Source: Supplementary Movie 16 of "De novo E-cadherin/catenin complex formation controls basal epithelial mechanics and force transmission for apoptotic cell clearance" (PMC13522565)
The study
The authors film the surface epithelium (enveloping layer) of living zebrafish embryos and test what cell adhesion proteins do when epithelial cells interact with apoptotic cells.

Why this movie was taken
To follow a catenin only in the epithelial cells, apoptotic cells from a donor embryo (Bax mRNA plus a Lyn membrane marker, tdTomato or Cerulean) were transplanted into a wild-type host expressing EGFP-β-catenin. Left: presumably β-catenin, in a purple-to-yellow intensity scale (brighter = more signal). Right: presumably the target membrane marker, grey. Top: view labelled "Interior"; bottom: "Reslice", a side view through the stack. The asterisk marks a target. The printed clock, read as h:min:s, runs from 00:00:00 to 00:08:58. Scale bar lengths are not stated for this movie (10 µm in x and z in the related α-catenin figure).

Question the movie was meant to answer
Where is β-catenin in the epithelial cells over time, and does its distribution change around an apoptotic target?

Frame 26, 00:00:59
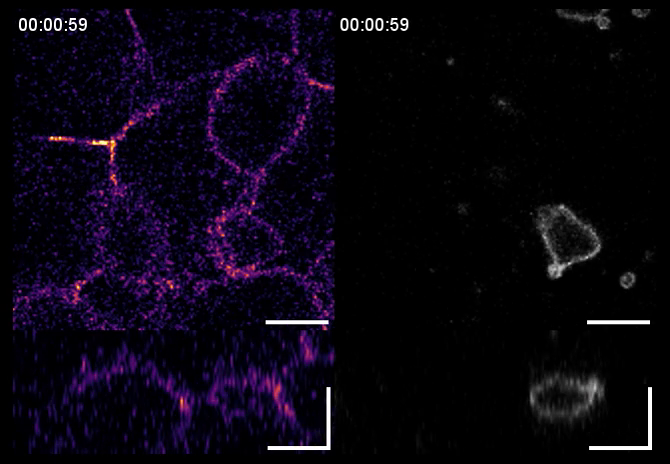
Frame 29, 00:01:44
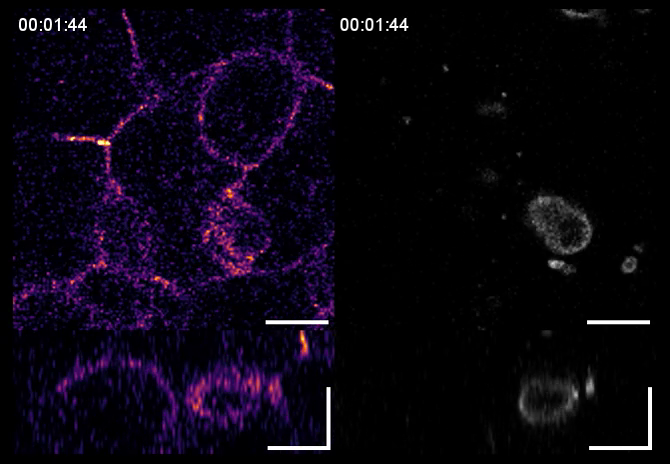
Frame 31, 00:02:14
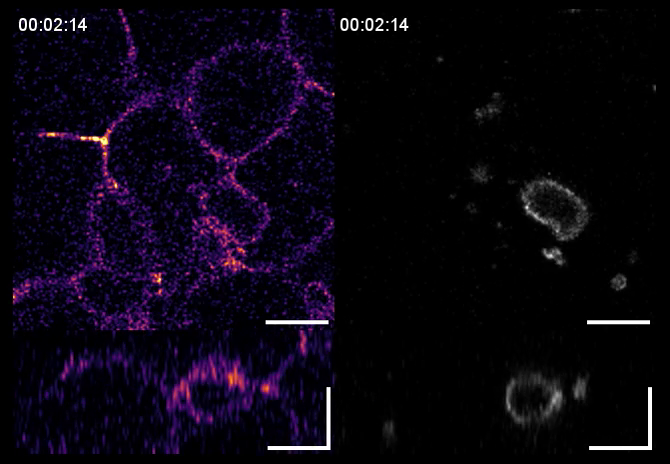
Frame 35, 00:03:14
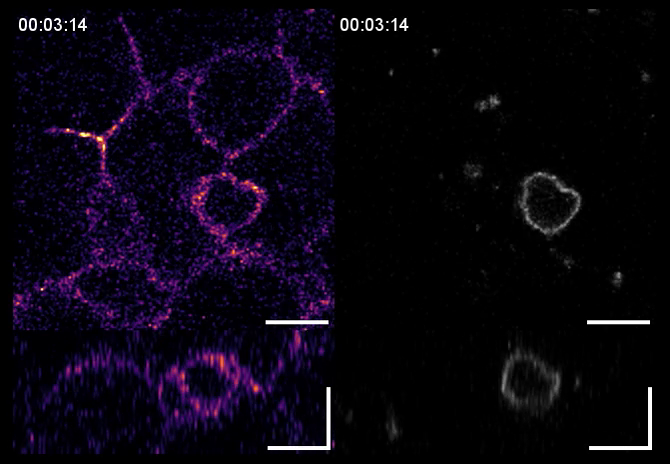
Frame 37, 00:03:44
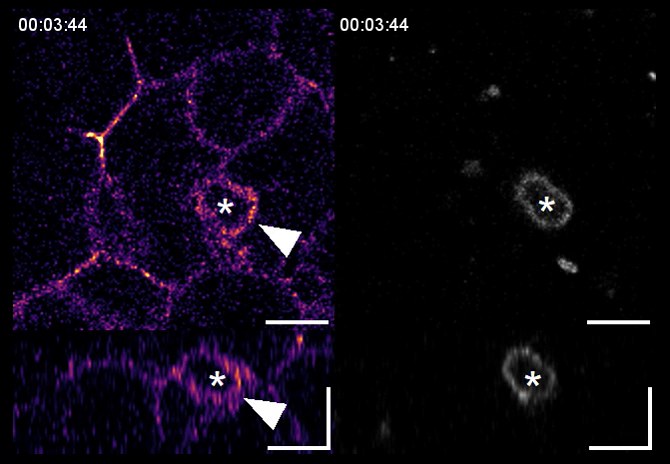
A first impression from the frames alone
Β-catenin enrichment shifts from the roof of the wrap to its flanks and underside as the target rises. Seen: host signal is a thick hood over the target at 2:14, nearly a ring at 3:14, and a U on the flanks and underside with a weak roof at 3:59. Established: β-catenin couples cadherins to actin at junctions, and a corpse made by Bax overexpression may still carry cadherin on its surface. Inference: the host may build an adherens-like contact that advances with the closing rim and dissolves behind it, so the cup would be polarised in time and not uniformly coated. The signal is noisy along the depth axis, and no host membrane marker corrects for folded or doubled membrane.

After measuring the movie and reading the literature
Adhesion protein ends up beneath a swallowed corpse
In the one filmed event, as a skin cell of a zebrafish embryo swallows a dying cell, the adhesion protein β-catenin is at first stronger above and beside the prey than beneath it, and at the end is strongest beneath it, before fading over a few minutes.

Three tests that the explanation needs cannot be run here: a host membrane marker, a marker of the cup opening, and a second β-catenin event. A fourth, another catenin, did not show the expected start: p120-catenin in Movie 24 runs from one bright flank to the underside without a measurable roof phase.

What is seen concerns one event. An epithelial cell of the zebrafish surface layer draws a dying cell inward over about four minutes. With an ellipse fitted to the target's own membrane, host β-catenin is higher above than below the target in 10 of 10 early frames (mean asymmetry +0.19). It is balanced around 3:00-3:30, and higher below in 22 of 22 distinct frames from 3:44 onward. The roof falls from about 46 to about 20 units while unengaged membrane nearby does not fade, so this is not bleaching. The underside signal returns to the neighbouring level near 7:14.

The first reader's description needs narrowing. The left flank, not the roof, is brightest in 7 of 10 early frames, and mean flank signal does not rise. The late U is lopsided. Before the cut at 4:14 the reversal rests on two noisy frames. Side-view landmarks jump at the cut, so the larger late values may be inflated. The target membrane is slightly biased the same way in those two frames, though far less.

My best reading, at about even odds, is that the adhesion complex follows the wrapping end of the cup and is lost behind it. Myosin II in Movie 20 has the same order, from above to flanks to beneath. But that movie is already top-biased at its first frame, because little host lies under an unwrapped target. Simple geometry can therefore produce the early half of the pattern, and membranes meeting at closure can produce much of the late half. The fall at the roof is the part that geometry explains least. Cadherin on the corpse is not needed, by the source paper's own experiments.

The authors pictured this same event in Supplementary Fig. 5C, with arrowheads moving from shoulder to underside. The text I read reports recruitment and phagosome localisation, not a shift. Main figures were available only as legends. The nearest outside result is rim-concentrated actin in macrophage cups (PMC8585483). What is left as new is a single β-catenin example in a living epithelium, which needs many closure-aligned events and a membrane ratio.

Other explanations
1. Geometry plus membrane amount, about 40%: host covers only the top early, then wraps below, and several membranes (phagosome, resealing basal, deep cells) meet under the target. Explains the early bias and much of the late underside (about twofold over the dome). Does not easily explain the roof falling to about 20. Not excluded, as no host membrane marker exists.

2. Stationary basal pool with the target rising through it, about 5%. For: flat centroid. Against: peak row follows the roof (54 to 30) to 3:14, reads 34 at 3:29, then 66 at 3:44 before the cut.

3. Artefact, about 5%: depth loss is not favoured because the target membrane does not change in step, although gAI is slightly negative at frames 37/48. A side-view shift at 4:14 may inflate the late values, but the sign had changed by 3:44.

4. Signal from the corpse: low, donor untagged. Deep-cell contribution below the target remains possible.

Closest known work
Nearest outside the source: PMC8585483 (opened, passages read). Macrophages taking up IgG-coated beads concentrate F-actin at the cup rim, and myosin II is linked to closure and possibly to actin loss at the base. Same: a structure travelling with the rim and depleted behind. Differs: actin and Fc receptor, cultured macrophages. Left as new: a β-catenin roof-to-underside reversal in one epithelial uptake in vivo.

PMC13522565 (source, opened): same event; reports recruitment and phagosome localisation, not the shift.
PMC6425032 (opened, passages): Fc-receptor adhesion sites form and disassemble with the moving actin wave; different receptor and cell.
PMC4648412 (opened, passages): α-catenin and adherens junctions are needed for cell-in-cell invasion; no cup profile in the passages read.
PMC9485704, PMC5380344: search abstracts only, not opened; actomyosin and Rho GTPases at cups.

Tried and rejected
Threshold segmentation caught the scale bar, then fragments or the asterisk in several frames; both discarded for ellipse fits. Lab-frame centroid: inconclusive, noise-biased. Tight-junction landmark: jumped between structures, unused. Movie 15: too noisy, one flank only. Movies 14 and 21: no side view. p120 sector values: against a roof-first phase. An earlier statement that the cut at 4:14 affects only the top view is withdrawn, because side-view landmarks jump there. The claims of a roof-first cap and of p120 as support are withdrawn too.

